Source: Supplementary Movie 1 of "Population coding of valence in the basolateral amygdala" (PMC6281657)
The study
The authors image neurons in the basolateral amygdala (BLA) of awake, head-restrained mice through an implanted GRIN lens with a one-photon miniature microscope, before, during and after learning of tone-water and tone-air-puff associations.

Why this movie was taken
It illustrates the image processing (CNMF-E). A wild-type mouse with virally delivered GCaMP6f (calcium indicator, brighter when calcium rises) receives air-puffs to the face. After the title card, synchronous panels show: raw data, raw minus background, denoised (top); modelled background, residual, example traces (bottom). Colour is signal intensity (blue low, yellow high; residual runs from negative to positive). Numbered outlines 1-3 in the denoised panel correspond to traces 1-3. Separate trials are stitched together; solid black lines mark trial onsets. The red dashed lines are probably the air-puffs, but this is not confirmed. Acquired at 10 frames per second; the clock counts stitched time. No spatial scale is given.

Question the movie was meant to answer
Can the signals of individual neurons be separated from the background fluorescence, and what do their time courses look like?

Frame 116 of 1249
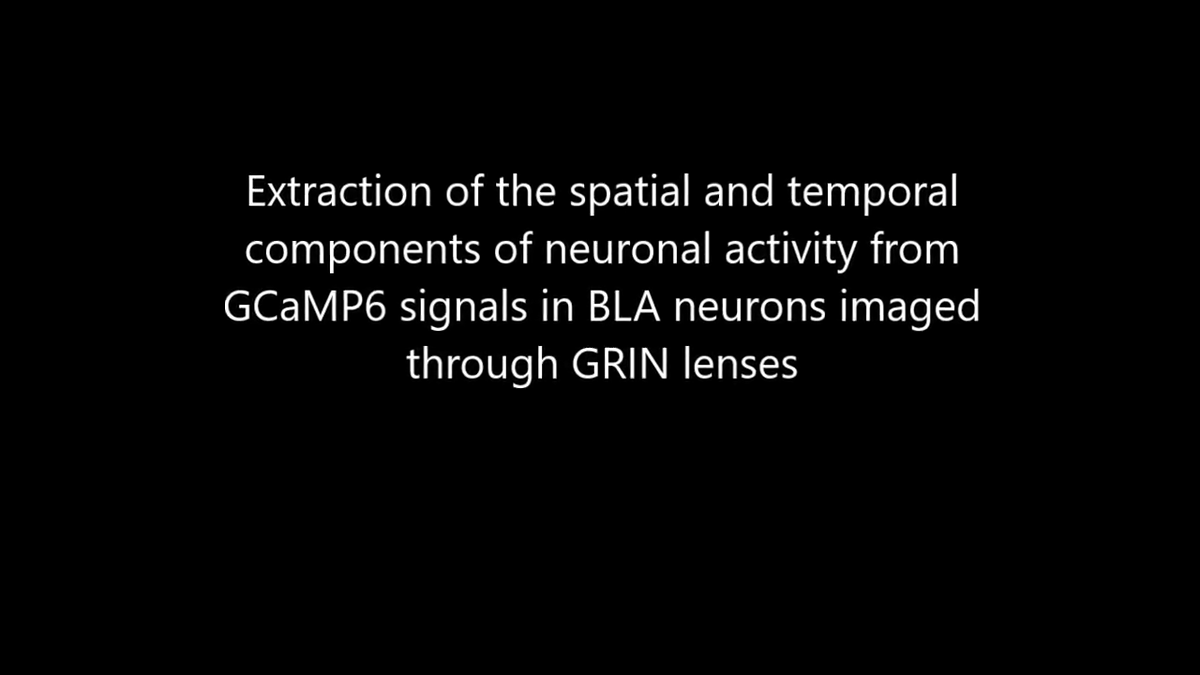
The basolateral amygdala links sensory events to their value. In other work, its neurons, mostly glutamatergic projection cells held in check by local GABAergic interneurons, receive thalamic and cortical input and drive the central amygdala, striatum and prefrontal cortex, promoting defence or reward seeking. An air-puff to the face is innately aversive, and somatosensory and nociceptive pathways probably carry it here, where some neurons should fire and others stay silent or be inhibited.

When a neuron spikes, voltage-gated channels admit calcium, which binds GCaMP6f and brightens the cell. The indicator rises within tens to hundreds of milliseconds and decays more slowly, so each transient is a smoothed report of a spike or burst; inhibition of a cell that is already quiet can go unseen. One-photon light through the GRIN lens also collects fluorescence from out-of-focus somata and neuropil, whose shared fluctuations could pass for synchronous firing. The experiment therefore asks whether each cell's own calcium signal can be separated from that background, and when it rises relative to the puffs.

No neurons are visible yet: the frame holds only a title card naming GCaMP6 signals in BLA neurons, so it says nothing about their resting activity or response to the puff.

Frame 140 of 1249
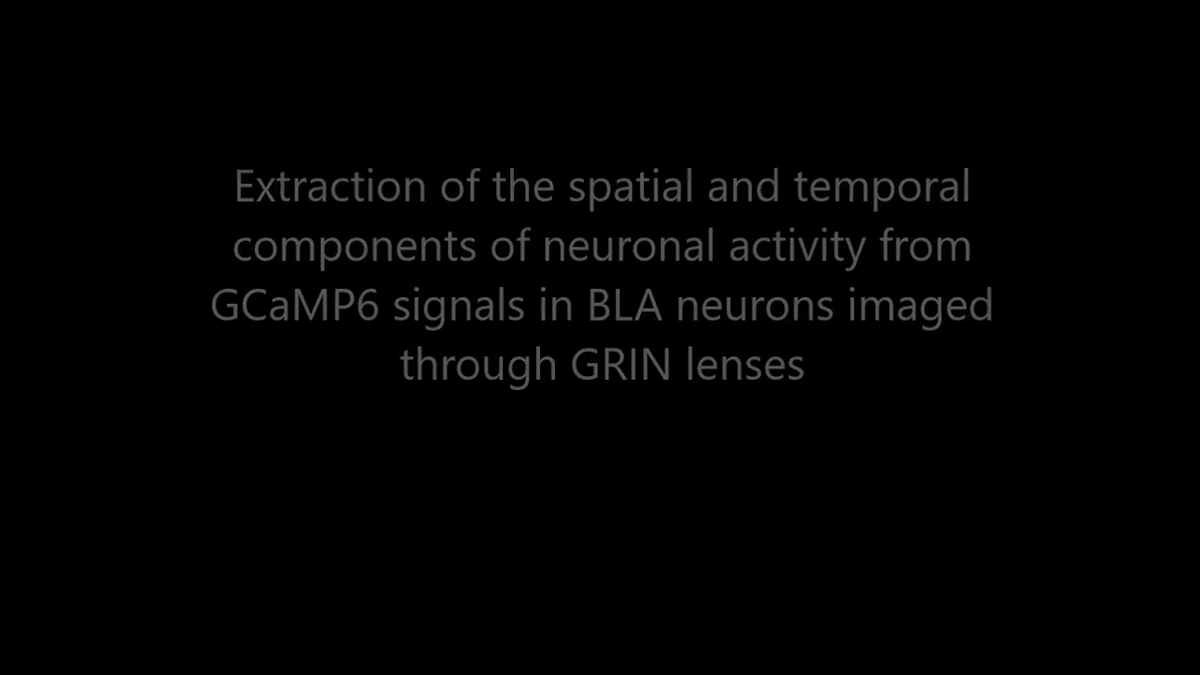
The amygdala neurons are still out of view: only the title card is on screen, and its fading is video editing, not a fall in GCaMP6f fluorescence or calcium. This interval therefore says nothing about whether any neuron fired, fell silent or responded to an air-puff.

The title does name the two properties that should identify each neuron once imaging begins. Its spatial component is the footprint of the soma, which stays in place because the cell does; its temporal component is the rise and decay of calcium within that footprint. Neighbouring neurons can overlap in a one-photon image yet still be told apart if they spike at different times, whereas cells that always fire together would be harder to separate. Out-of-focus fluorescence should instead spread broadly across many footprints.

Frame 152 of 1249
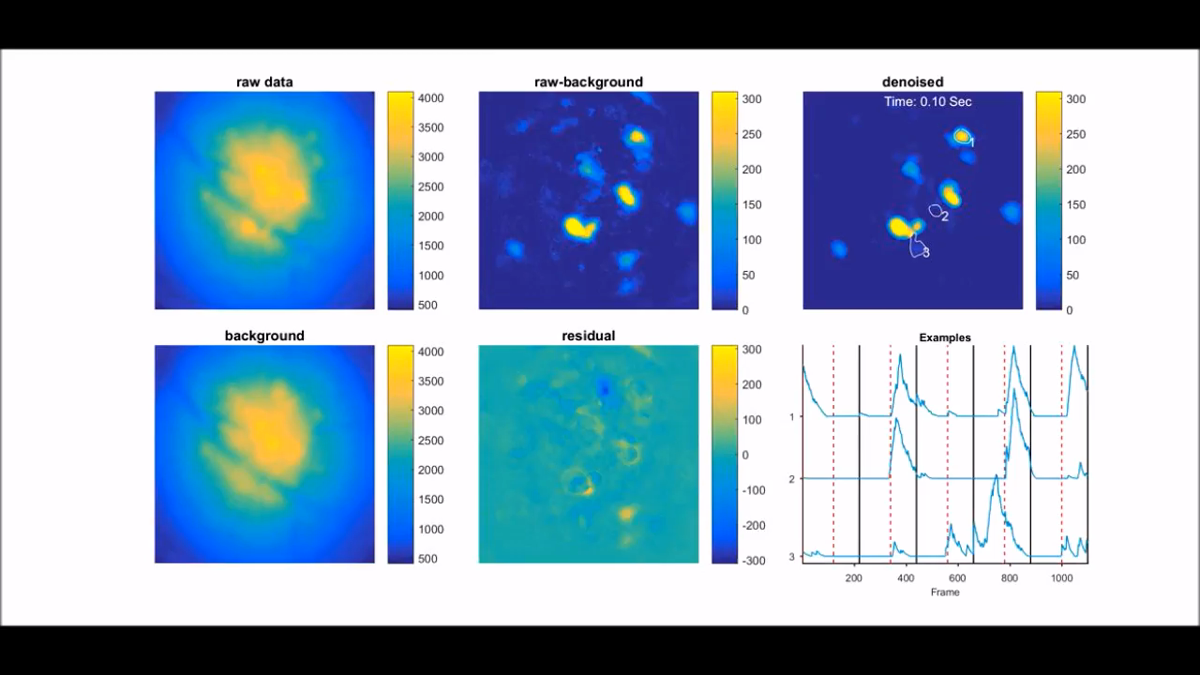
A sparse set of BLA neurons is already active at 0.10 s, well before the first dashed line, so this activity cannot be a response to that putative puff. It is probably ongoing firing or an aftereffect of earlier events. Neuron 1 holds elevated calcium while 2 and 3 are near baseline, although 3 lies beside a strongly active pair. Neighbouring cells therefore do not simply rise and fall together.

Neuron 1's trace starts high and takes roughly 8 s to reach baseline. GCaMP6f after one spike usually decays much faster, so tapering spiking or slow calcium clearance probably prolongs it; the rise came before recording began.

Out-of-focus tissue dominates the raw fluorescence (thousands of units, versus hundreds in the somata), and subtracting it exposes the cells. The separation is imperfect: rims around active cells and a soma-like spot persist in the residual, suggesting imperfect footprints and perhaps an unmodelled neuron.

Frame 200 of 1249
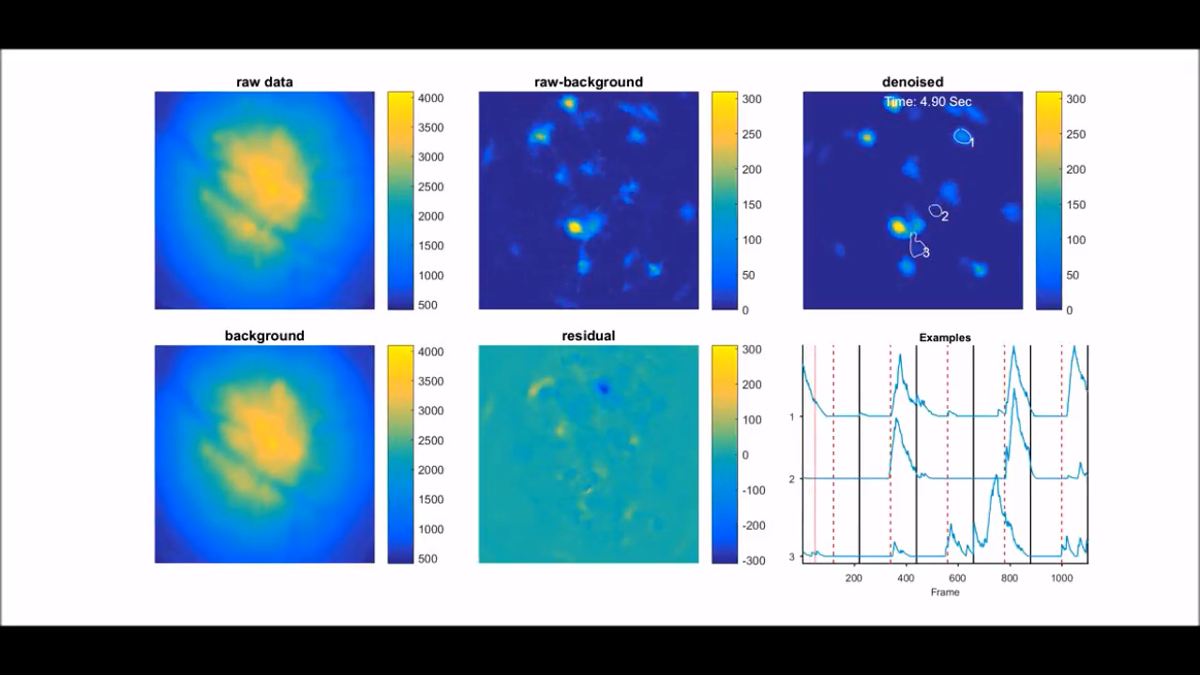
The active set of BLA neurons turns over with the first dashed line still several seconds away, so this is ongoing, puff-independent firing unless it trails an earlier event. Neuron 1 and the strongly active cell between 1 and 2 decline at different speeds: by 4.9 s the cell between them has lost about 90% of its signal and neuron 1 about 70%, probably because firing tapers off and calcium is cleared. Meanwhile, cells near the upper and lower edges of the field brighten from about 2 s. One toward the upper left peaks near 4.0 s after rising for about a second, and one at the upper edge climbs for some 3 s, which suggests runs of spikes rather than single ones. Neuron 2 stays silent, and 3 shows only a small bump.

In the adjoining pair beside 3, one cell dims well before its partner. These opposing time courses within a nearly constant background argue against shared out-of-focus fluorescence as their source.

The soma-like residual spot also fades over seconds, like a calcium transient, strengthening the case for a missed neuron. A new residual arc beside a newly active cell could be an imperfect footprint or a neurite.

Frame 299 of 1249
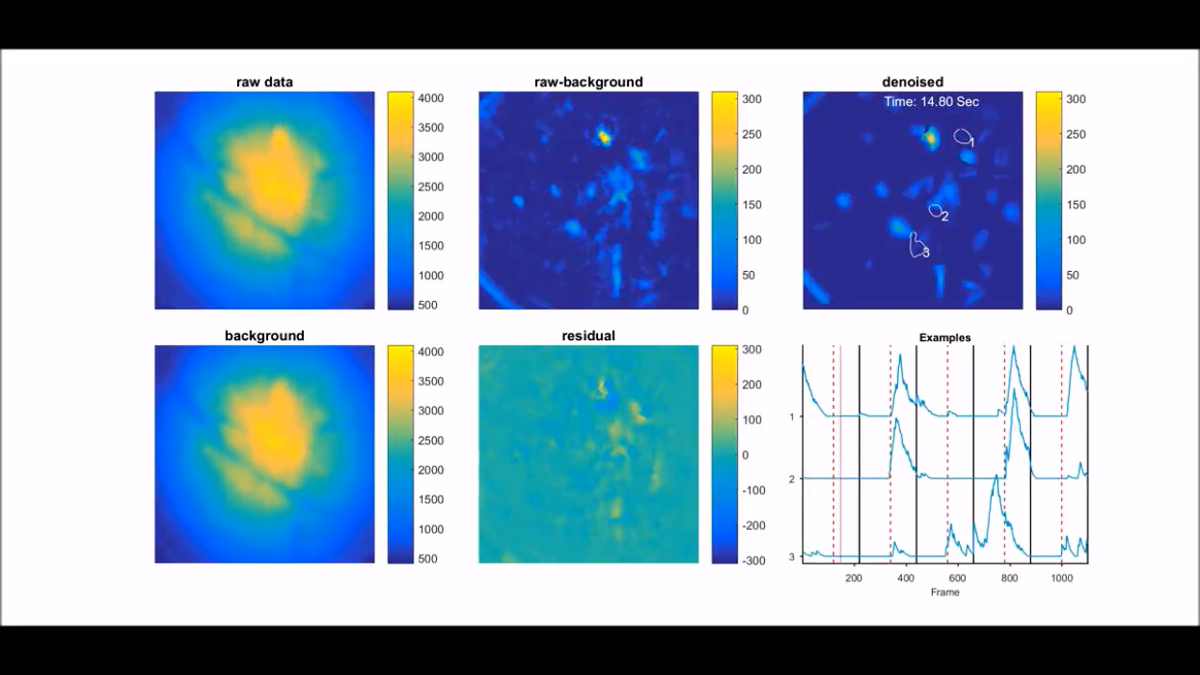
A small group of BLA neurons bursts before the first dashed line (about 12 s), so if that line is the puff, the puff did not trigger them. Between about 5 and 8.5 s, three separated cells brighten strongly. They then decay at different rates: the central one fades first, while the one nearest neuron 1 stays bright past 13 s, which suggests longer firing rather than a shared optical signal.

The line itself brings a jolt. By 12.1 s, one sampled frame after it, the edge arc and elongated structures appear and the whole image shifts by a fraction of a percent of the field; both fade within a second or so. A flinch, or the push of the puff, would explain this, and its timing supports reading the line as the puff. A second event follows at 14.8 s: the background rises about 6%, weak signal spreads over many cells and the arc returns. Synchronous neuropil activity could produce it, with renewed movement contributing. The arc's presence in the denoised panel shows that not every extracted component is a soma. Neurons 1–3 stay flat, so none visibly responds on this trial.

The paired positive and negative residuals at the brightest cell probably reflect a poor footprint, not inhibition.

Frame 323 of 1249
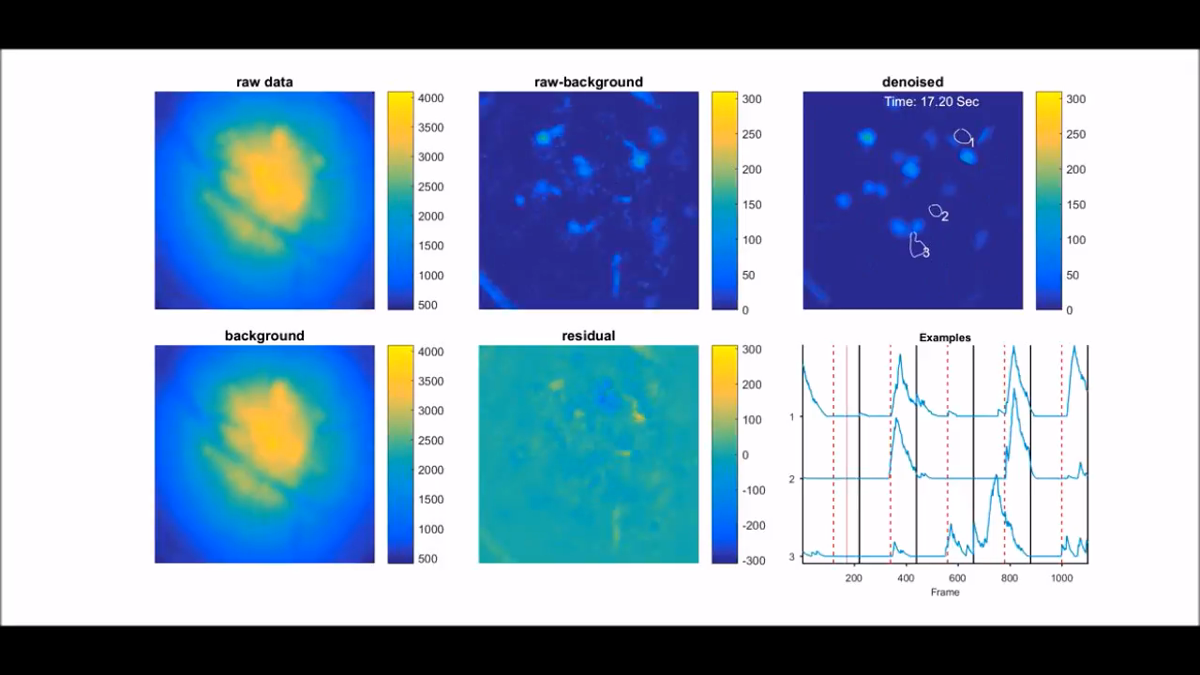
BLA activity passes to a new set of neurons while the field-wide signal proves brief. The cell just below neuron 1, which had begun to rise near 13.6 s, peaks around 16.0 s; the one near the upper left edge climbs from 15.4 s to its peak at 16.0–16.3 s, and a central cell and, very weakly, the partner beside 3 follow by 16.6 s. These onsets are spread from about 1.5 to more than 4 s after the first dashed line, so they look more like delayed or ongoing firing than one direct puff response. The formerly brightest cell fades within about a second, probably because its firing stopped, though part of the drop may be the end of movement.

The edge arc and elongated structures vanish by 15.4 s, then reappear together, weaker, at 17.2 s, when the whole image again shifts slightly while few cells change. Brain movement therefore accounts for them better than puff-evoked neuropil activity.

Neurons 1–3 stay flat. A residual arc persists beside the cell below 1, suggesting that its footprint is incomplete.

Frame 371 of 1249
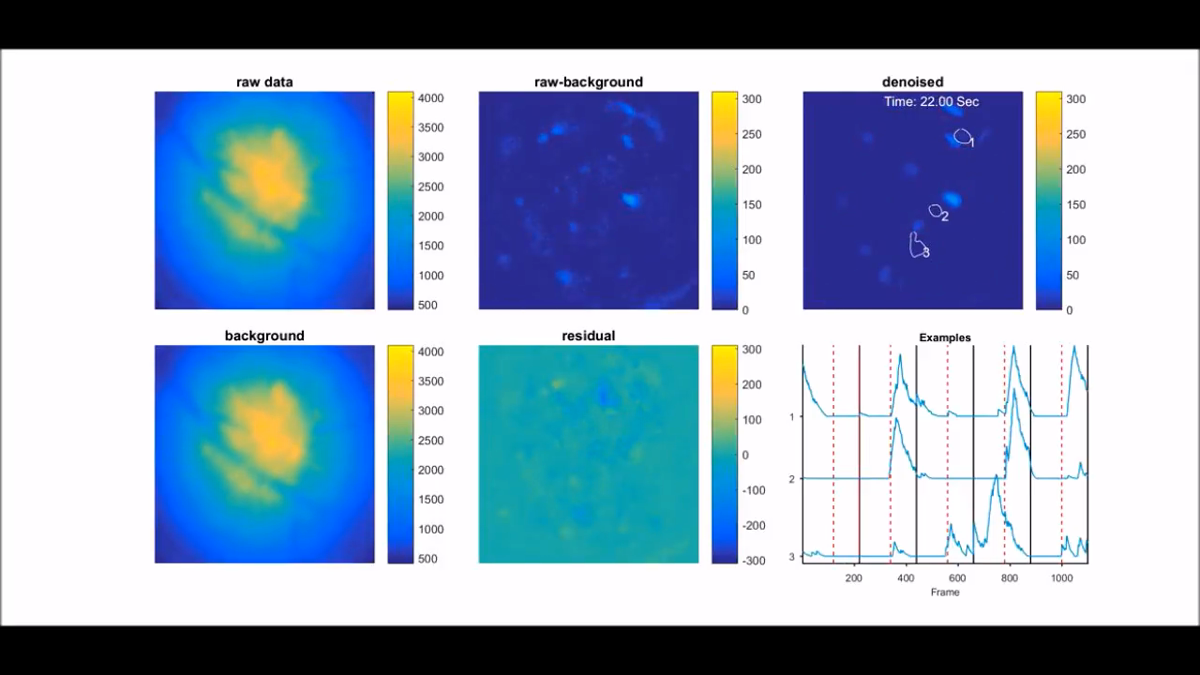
The first trial winds down with a further handover of activity in the BLA. The cells active at 17.2 s, near the upper left edge, at the centre and in the pair beside 3, dim gradually over 2 to 4 s, as expected if firing tapers and calcium is cleared. Meanwhile a cell beside neuron 1 brightens around 19.0 s, one at the upper edge by 19.6–20.5 s, and one beside neuron 2 by 21.4 s. With onsets 7 to 9 s after the first dashed line, these are more likely ongoing firing than a direct puff response. Neuron 2 stays flat beside its active neighbour, so little light leaks between them.

The edge arc is gone by 18.1 s, returns faintly at 19.0 s, then vanishes while somata stay bright, so the two signals are separable. Near the upper left edge, background subtraction shows two adjoining cells but the denoised panel keeps one; the other remains in the residual, strong evidence of a missed neuron.

The 22.0 s frame sits at a trial onset, so its new lower cell and trace 1's tiny step may reflect the stitch.

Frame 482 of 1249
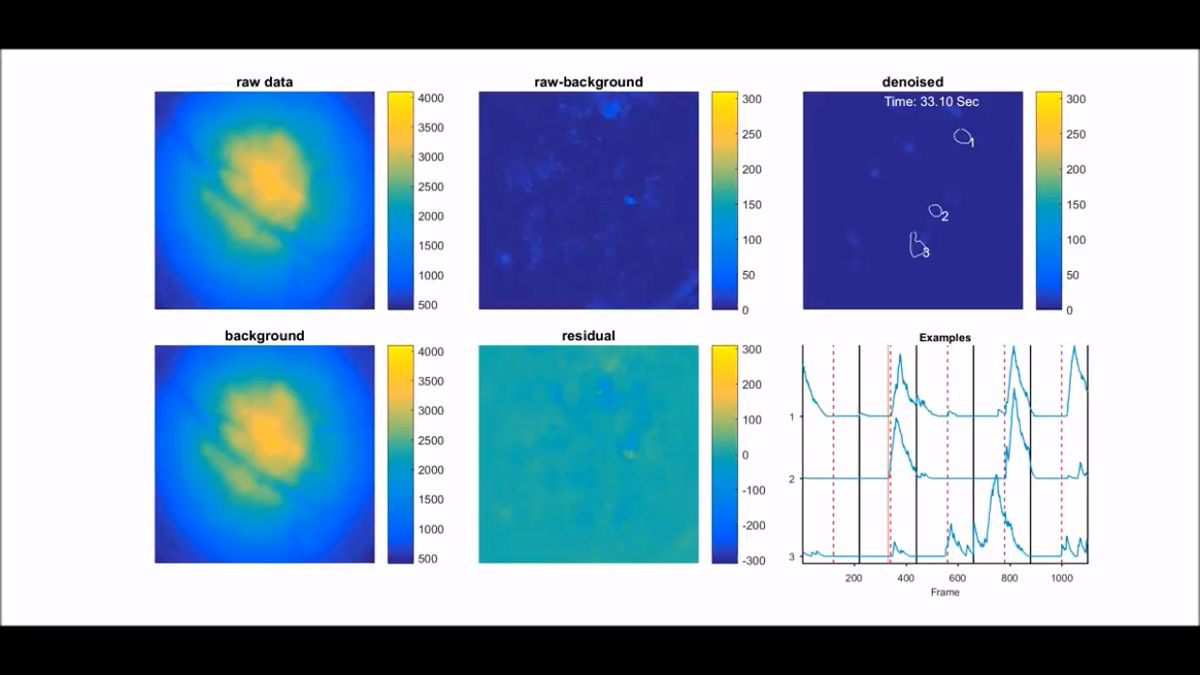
The BLA keeps up sparse, shifting activity through the second trial's baseline, then falls nearly silent just before the second dashed line (about 34 s). The cell beside neuron 2, dark at 25.9 s, is strongly active at 27.7 and 29.5 s, probably from a burst or repeated spiking, then fades by 33.1 s as its calcium clears. Neuron 2 stays flat beside it, so this rise is the neighbour's own. A lower cell near the field edge follows a different course, bright at 23.8 s and gradually declining. Another fires by 29.5 s; the denoised panel captures only part of that two-lobed signal, and the remainder in the residual may be a missed neighbour.

At 31.3 s, elongated structures and an edge arc briefly reappear, now before the line. That shows they need no puff and strengthens the case for spontaneous movement, although neuropil activity could contribute.

Neurons 1–3 are at baseline at 33.1 s, so any rise from here can be timed against the line.

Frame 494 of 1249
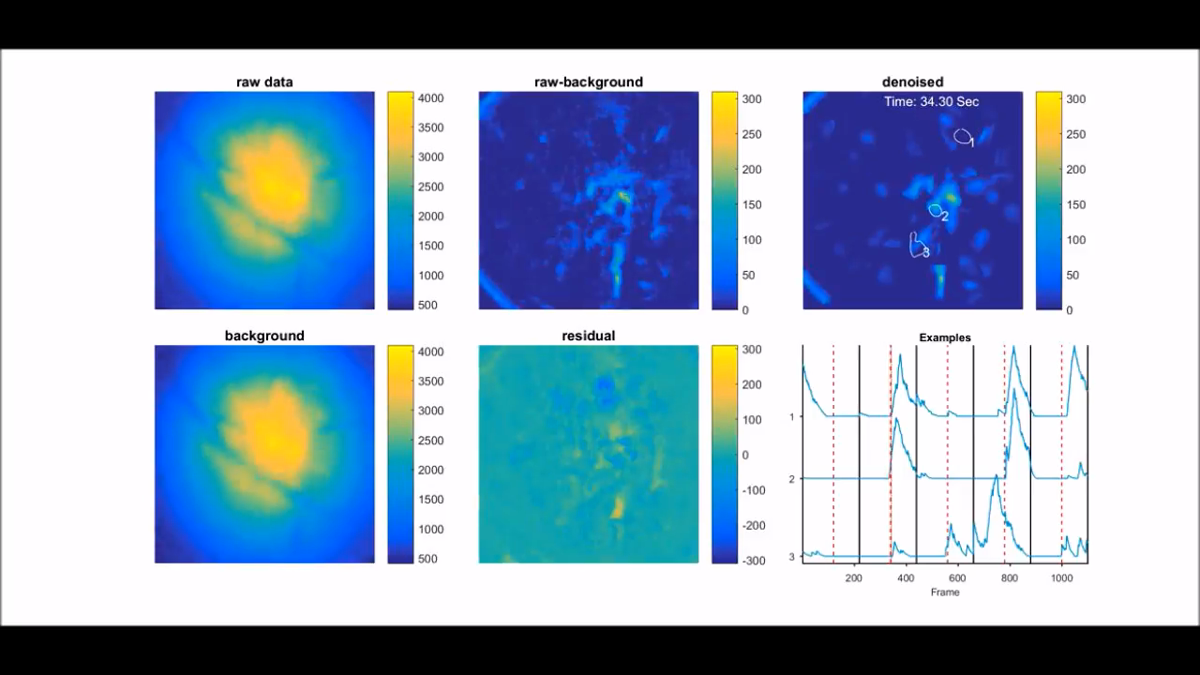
A jolt and then a widespread response sweep this patch of BLA around the second dashed line (about 34 s), as expected if the puff makes the mouse flinch and drives shared excitatory input. From near-silence at 33.4 s, the edge arc, an elongated structure and neuron 2 appear together by 33.7 s, some 0.3 s before the plotted line; that gap is small enough to be an alignment error, but it means the line is not an exact onset marker. The image shift is largest at 34.0 s, about 0.6% of the field's width, and mostly gone by 34.3 s. The cluster around 2 and many scattered cells instead strengthen, while background fluorescence starts to climb, by about 8% in a single sampled step.

The arc is already receding as the cells brighten, so the sequence suggests a flinch followed by real calcium entry rather than motion alone. The background rise could be synchronous neuropil and out-of-focus cells, or a focus shift. Neuron 2's trace starts a large transient here, so spiking probably has begun; neuron 1 is still dark, suggesting weaker or later recruitment, and 3 shows little.

Positive residual along the elongated structure and negative patches near the centre show the separation is strained when everything brightens together, so small rises in single cells remain doubtful.

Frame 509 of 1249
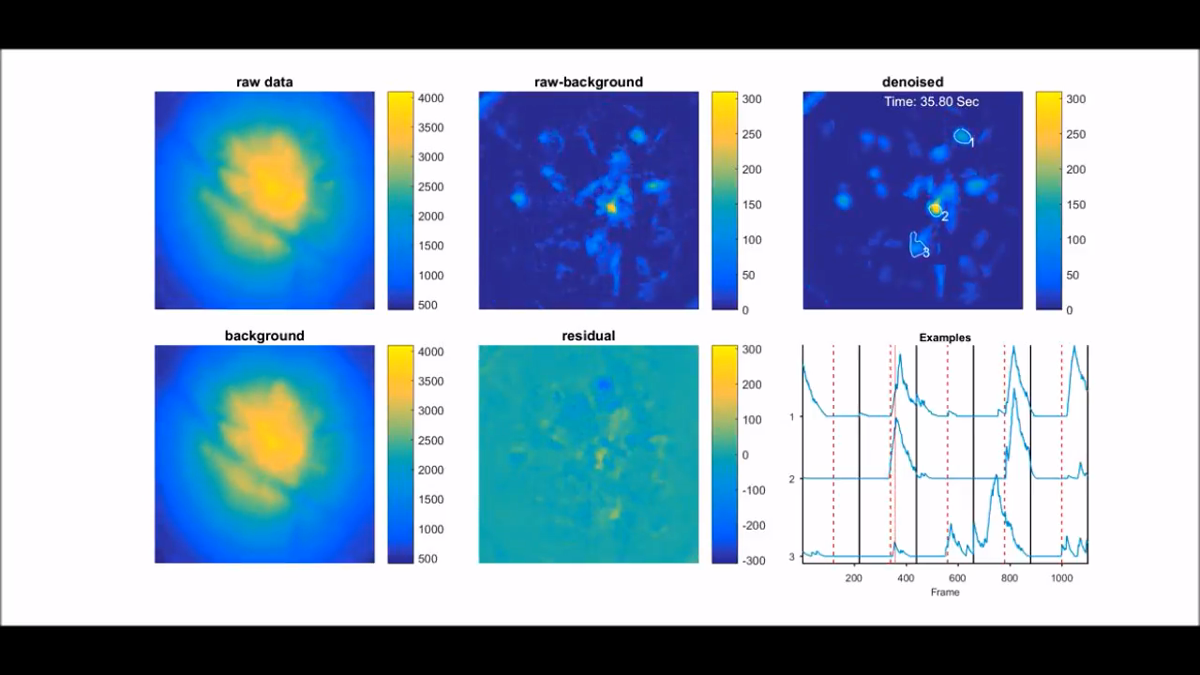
The BLA response resolves from a diffuse surge into lasting calcium signals in particular neurons, about 1–2 s after the second dashed line. The background peaks at 34.6 s, roughly 15% above its level before the line, and then subsides, while neuron 2 climbs steadily to near its peak by 35.5–35.8 s. GCaMP6f can report a brief burst faster than that, so repeated spiking probably sustains the rise. Neuron 1 begins to brighten at 34.6–34.9 s, just as the surge crests, and its trace is still climbing at 35.8 s. Neuron 3 shows only a small bump, while isolated cells on either side of the central cluster join by 35.5 s. This staggered recruitment suggests that cells differ in input strength or are driven through local circuits.

One stretch of the edge arc is gone by 35.5 s while these somata brighten, although another persists; with the whole-image shift already near zero, movement alone cannot explain the cells. The bright spot beside 2 peaks at 34.6 s and falls by more than half by 34.9 s, and a dark residual spot above it deepens at the same moment. Both track the background surge, so part of that spot is probably background that the model misplaced rather than a cell's spike.

